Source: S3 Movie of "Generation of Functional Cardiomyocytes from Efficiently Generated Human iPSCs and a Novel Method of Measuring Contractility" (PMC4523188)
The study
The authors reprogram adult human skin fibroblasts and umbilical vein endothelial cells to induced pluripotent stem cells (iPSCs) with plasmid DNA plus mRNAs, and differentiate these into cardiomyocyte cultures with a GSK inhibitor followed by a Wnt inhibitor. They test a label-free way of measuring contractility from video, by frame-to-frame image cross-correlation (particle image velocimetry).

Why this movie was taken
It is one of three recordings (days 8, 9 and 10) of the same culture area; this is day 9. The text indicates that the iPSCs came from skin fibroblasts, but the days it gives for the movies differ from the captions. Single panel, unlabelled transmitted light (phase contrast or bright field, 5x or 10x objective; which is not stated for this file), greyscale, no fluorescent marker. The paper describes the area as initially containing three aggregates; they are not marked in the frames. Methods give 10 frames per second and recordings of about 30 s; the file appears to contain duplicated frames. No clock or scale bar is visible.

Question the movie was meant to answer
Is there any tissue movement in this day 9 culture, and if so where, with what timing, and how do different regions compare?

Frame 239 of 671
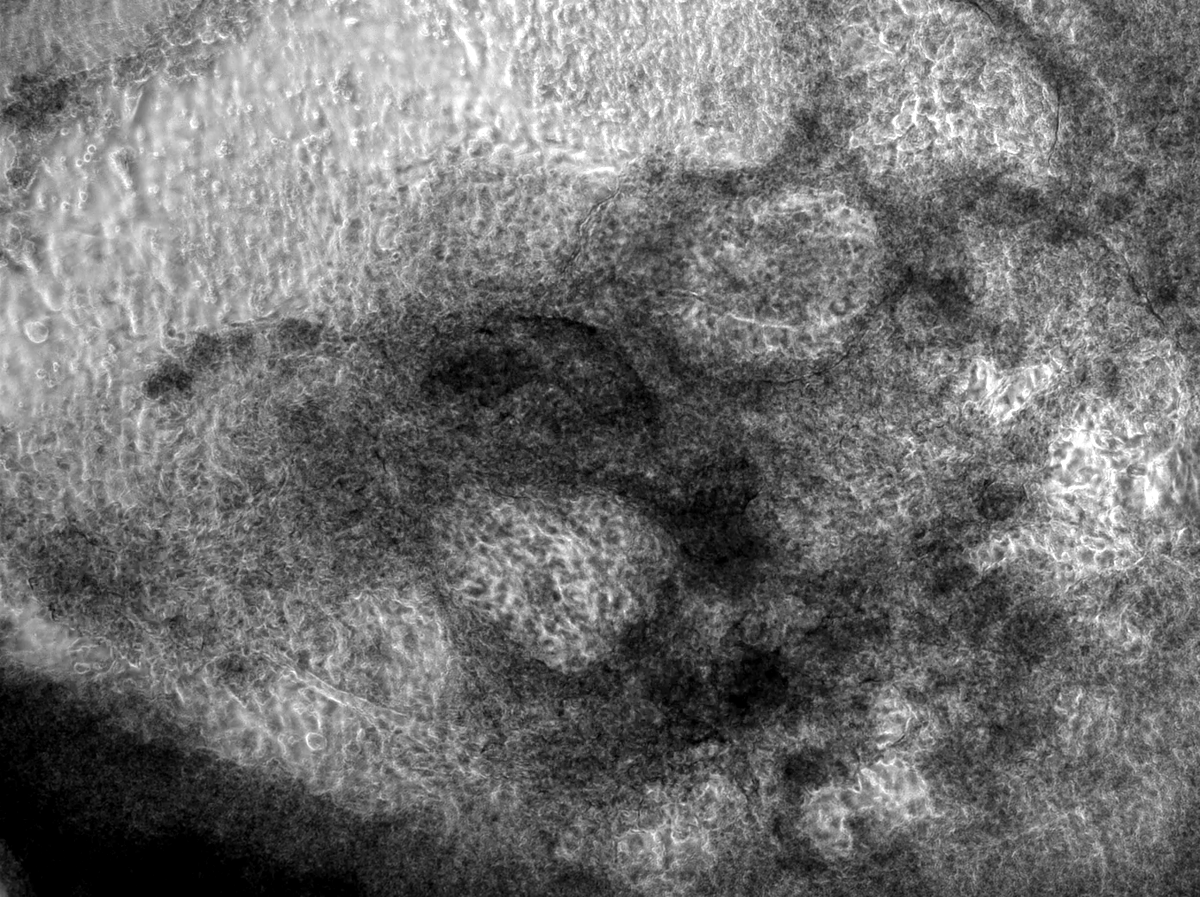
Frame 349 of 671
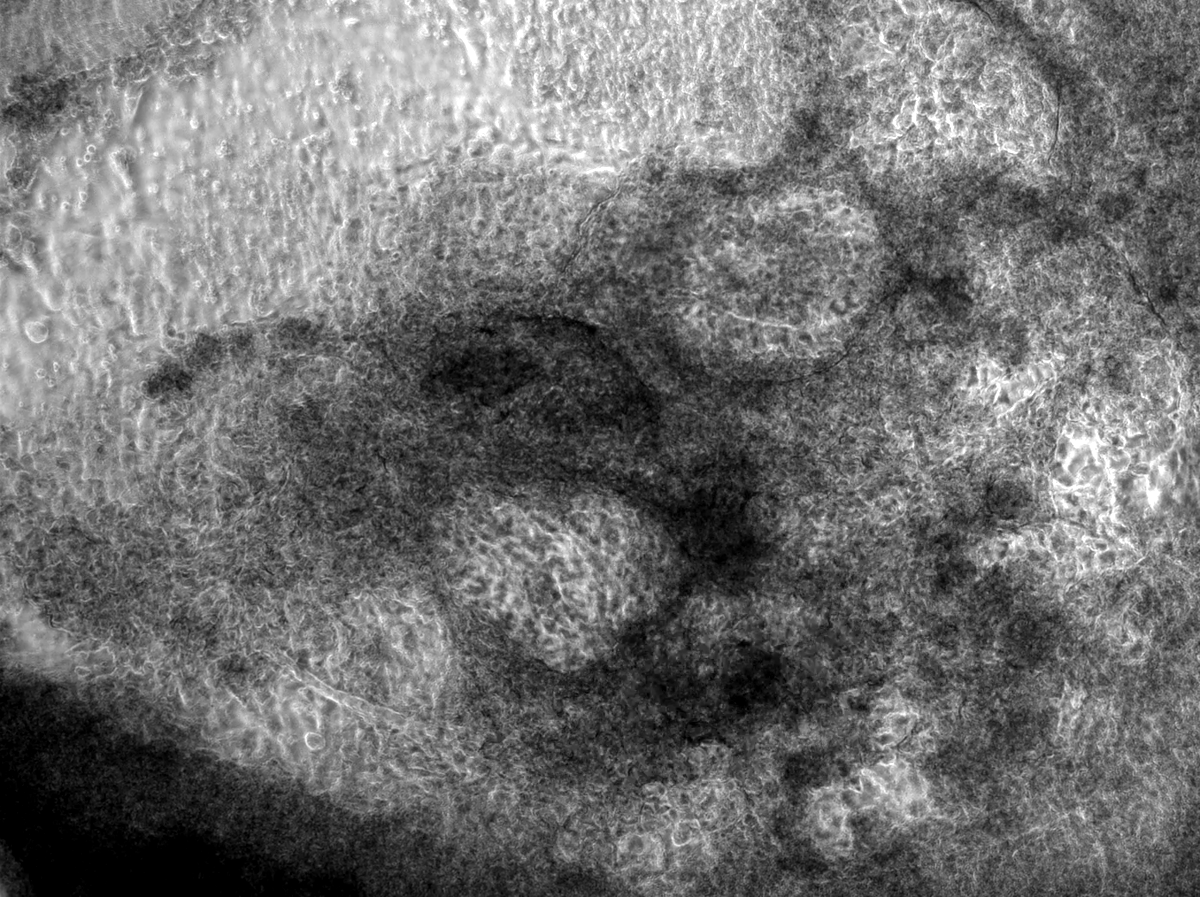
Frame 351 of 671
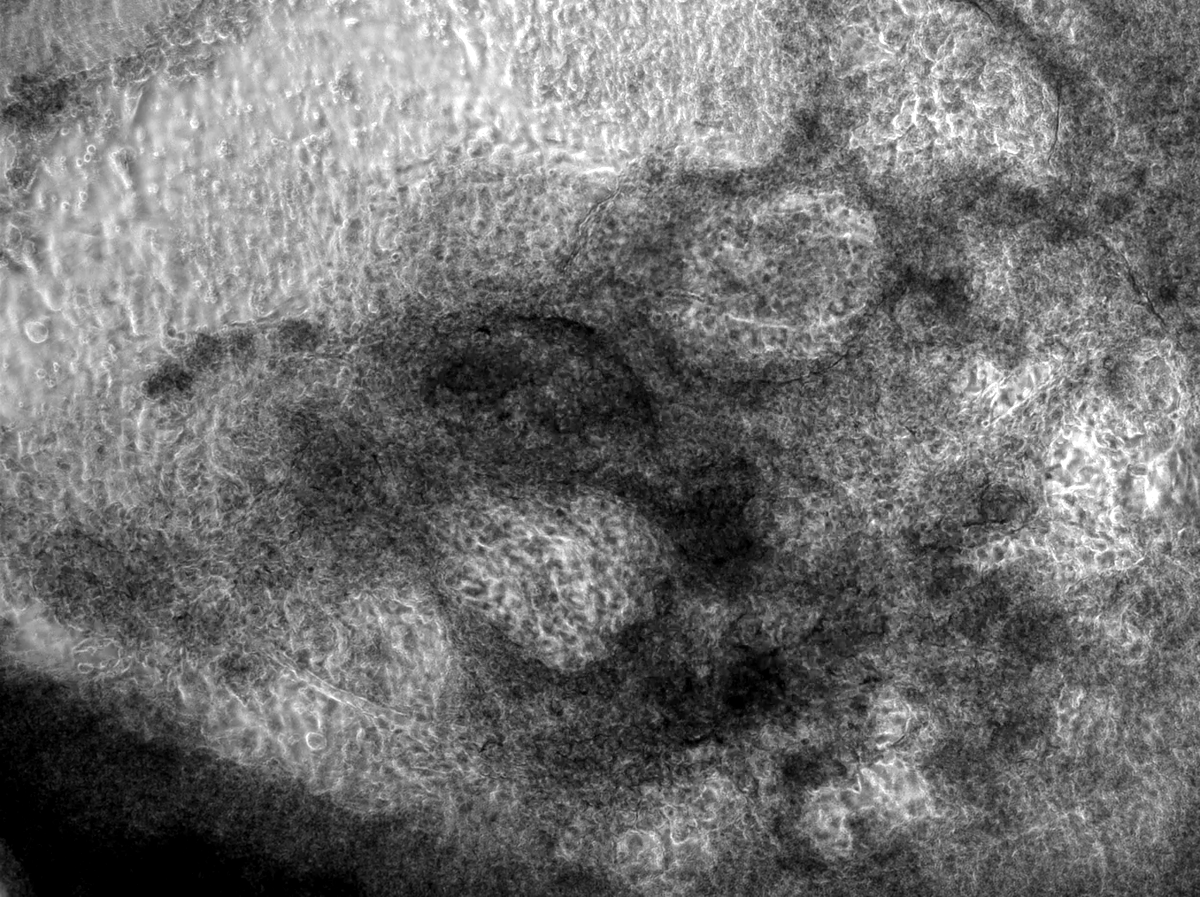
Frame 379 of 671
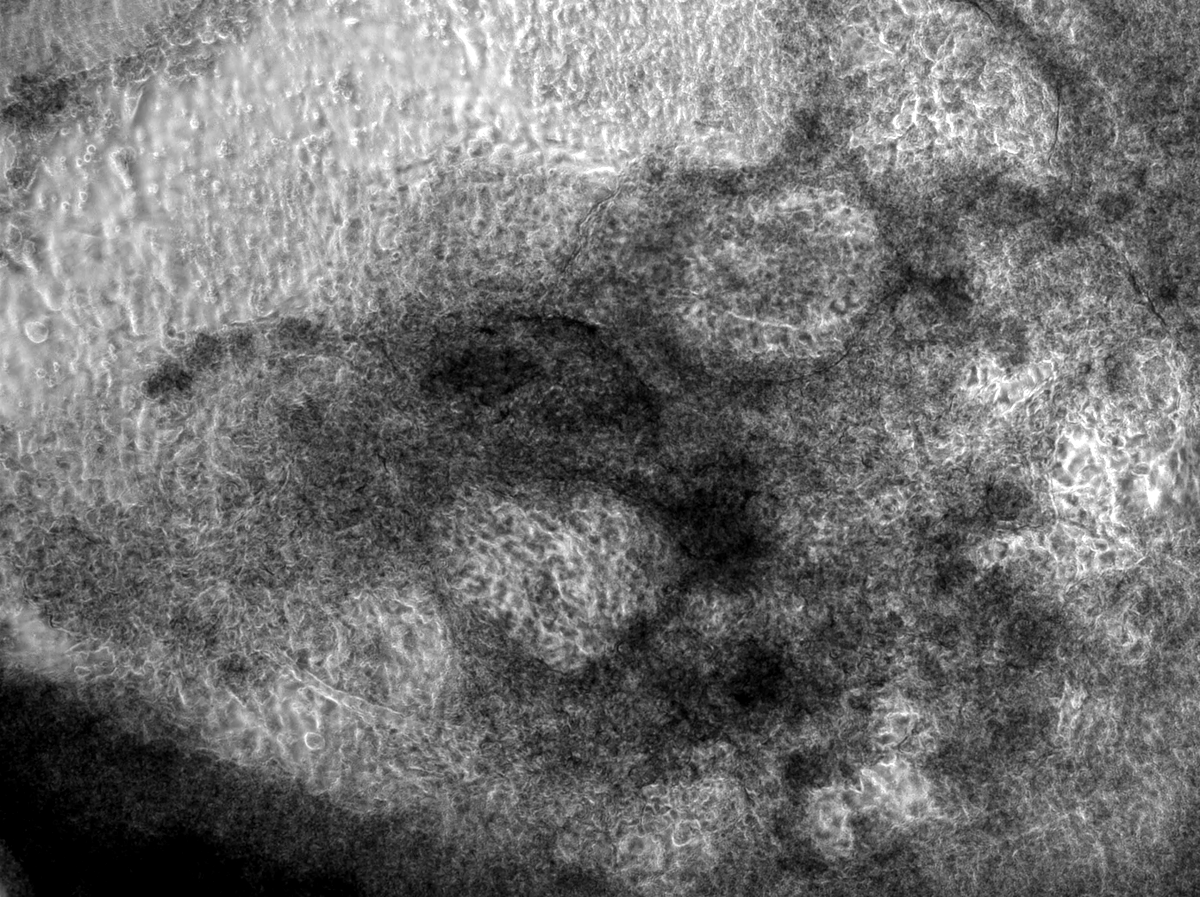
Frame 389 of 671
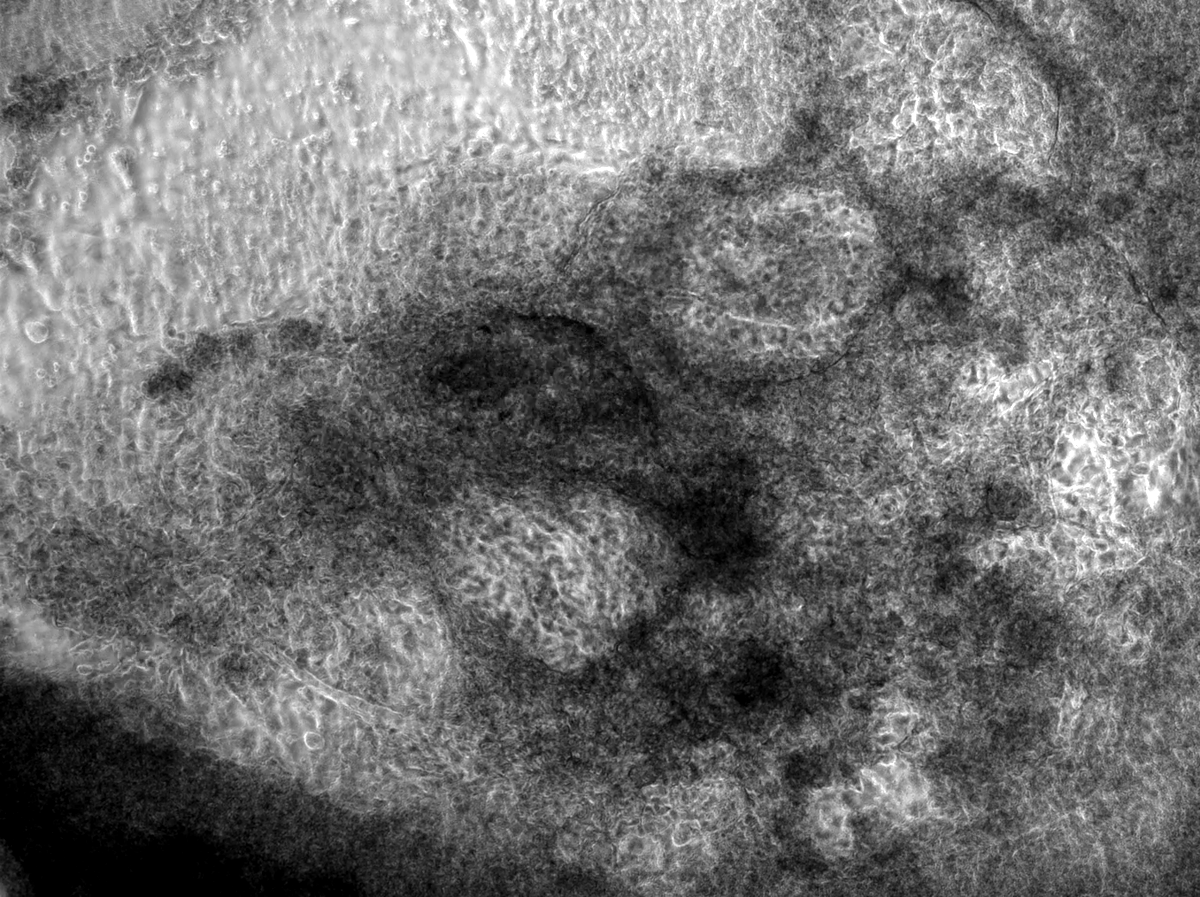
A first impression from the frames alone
Flank–clump–flank double contractions look like echo beats, perhaps circulating around the lower island. Seen: at 195, 265 and 389 the flank contracts alone, the lower clump and band follow 6 to 10 frames later, and the flank contracts again about 2 frames after that (203, 277, 397). Its second contraction therefore comes only 8 to 12 frames after its first. The single very early clump beat (429) follows the shared flank contraction at 419 by 10 frames, within the range of the flank-to-clump delays. Inference: one mechanism could explain both patterns. Excitation travels slowly from flank to clump and returns quickly, so it re-enters tissue that has recovered (a reciprocal beat). The lower island or poorly excitable tissue near it could be the obstacle. Two independent pacemakers with one-way capture remain possible, and movement alone does not prove a circuit.

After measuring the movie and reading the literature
Neighbouring heart-cell patches show occasional echo-like double beats
In a dish of young human heart cells, one patch sometimes beats first, its neighbour follows late, and the first patch then beats again straight away (3 times in this movie, 4 the day before), but nothing shows a wave circling the island of cells between them.

What cannot be tested comes first: there is no voltage or calcium signal and no cut, and the sampling is two file frames. Any electrical mechanism is inferred.

The culture has two contractile units. One is the far-left flank, upper strip and upper ring; the other is the lower clump, its band and the strip below the island. In most day 9 beats the clump is level or ahead and the flank follows within two frames.

The three reported doublets are there. Flank onsets at 193.5, 263.7 and 388.1 are followed by the clump 6.7, 9.7 and about 5.5 frames later, and by a second flank contraction 1.1-1.8 frames after that. Two further flank-first beats, at 27.7 and 167.7, had shorter lags (4.2, 3.7) and no second flank contraction. A cruder magnitude threshold misses one to three of the doublets, but velocity maps, main-axis traces and the paper's plot show them.

Day 8 has four similar doublets among 16 flank-first beats, with slower returns (2.5-5.7 frames), and 7 of 31 flank beats without a clump beat. Pooled, second flank beats occur at lags of 5.6-9.7 (n = 7) and are absent at 1.9-6.1 (n = 14; P = 0.0007). This shows flank recovery, whatever fires the clump. Day 10 has no doublet in 45 beats; which unit leads there depends on the measure, so I do not claim that conduction improved.

Does the flank trigger the clump? On day 8, 0 of 20 clump beats fall 8.5-17 frames after a flank beat, against about 6.5 expected if independent. The result weakens to P 0.014-0.083 with other windows, and day 9 alone cannot decide (P = 0.19). I favour a single echo across a weak link (about 50%) over independent clump firing with capture (about 30%).

Circulation is not supported: 0 of 3 doublets show a front passing between the units or a further circuit. The clump starts from the same region when leading or following (median rho 0.87; single beats 0.50-0.93). The early beat at 428.5 has a lag of 11.1, outside the rest, and is one event. A stretch trigger is possible.

The paper plots the pairs in Fig 7D4 but describes only asynchrony giving way to synchrony. The nearest paper opened, PMC5929561, shows delay and failure between fused spheroids. What remains new is small: seven lag-dependent doublets in one culture.

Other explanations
1. Independent clump pacemaker with one-way capture of the flank: about 30%. For: own breakout region, clump ahead or level in 18 of the other day 9 beats; explains the lag rule equally; day 9 timing cannot exclude it (P = 0.19). Against: day 8 gap, 0 of 20, with window-dependent P.
2. Mechanical trigger (flank contraction stretches the clump unit and advances it): about 12%. For: the strip below the island moves the opposite way in flank-first beats. No test possible.
3. Circulation around the lower island: about 4%. Against: 0 of 3 doublets show a moving front between the two units' contractions, 0 of 3 go on to a further circuit, and sampling cannot resolve the return route. For: only the single 428.5 beat, whose lag is outside the others.
4. Passive pull or frame artefact: about 4%. For: the magnitude-threshold scoring misses 1-3 of the 3 doublets. Against: no second flank peak in the two short-lag beats; distinct frames; the paper's trace shows the pairs.

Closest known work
Nearest, PMC5929561 (opened): fused cardiac spheroids; action potentials cross a fibroblast spheroid with a step delay (102 vs 6 ms) or fail (9/35). Same: two muscle masses, slow or failing link. Differs: voltage-mapped; no return beat in the passages read.
PMC3123623 (opened): cardiomyocytes linked through fibroblasts, delayed and sometimes lost synchrony; ms delays; no reciprocal beat in the passages read.
PMC7210299 (opened): hiPSC-CM clusters with conduction delays and possible re-entry; optical mapping.
PMC7070090 (opened): sustained re-entrant waves in hiPSC-CM rings; imposed anatomy.
PMC4452796 (search hit only): re-entrant activity in neonatal rat monolayers.
Echo beats in atrioventricular tissue are established knowledge; searches 25 and 35 gave no matching culture paper.
Left as new: 7 lag-dependent flank doublets between two patches of one joining hiPSC culture, on days 8-9 only.

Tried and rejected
- Circulation around the island: no moving front or separate return route seen; too coarse to exclude a fast one.
- My earlier statement that flank-to-clump lag shortens on day 10: withdrawn. The order depends on the measure: main-axis signal puts the clump 1.1-4.5 frames behind in 45 of 45; magnitude puts it ahead in 33-34 of 45; the strip below the island leads in 42-43 of 45.
- My earlier statement of an asymmetric link on both days: narrowed; fast return is seen on day 9 only.
- Separate entry site into the clump: not seen.
- Early beat at 429 as the same mechanism: not supported, n = 1.
- Duplicates between kept frames could not be checked.

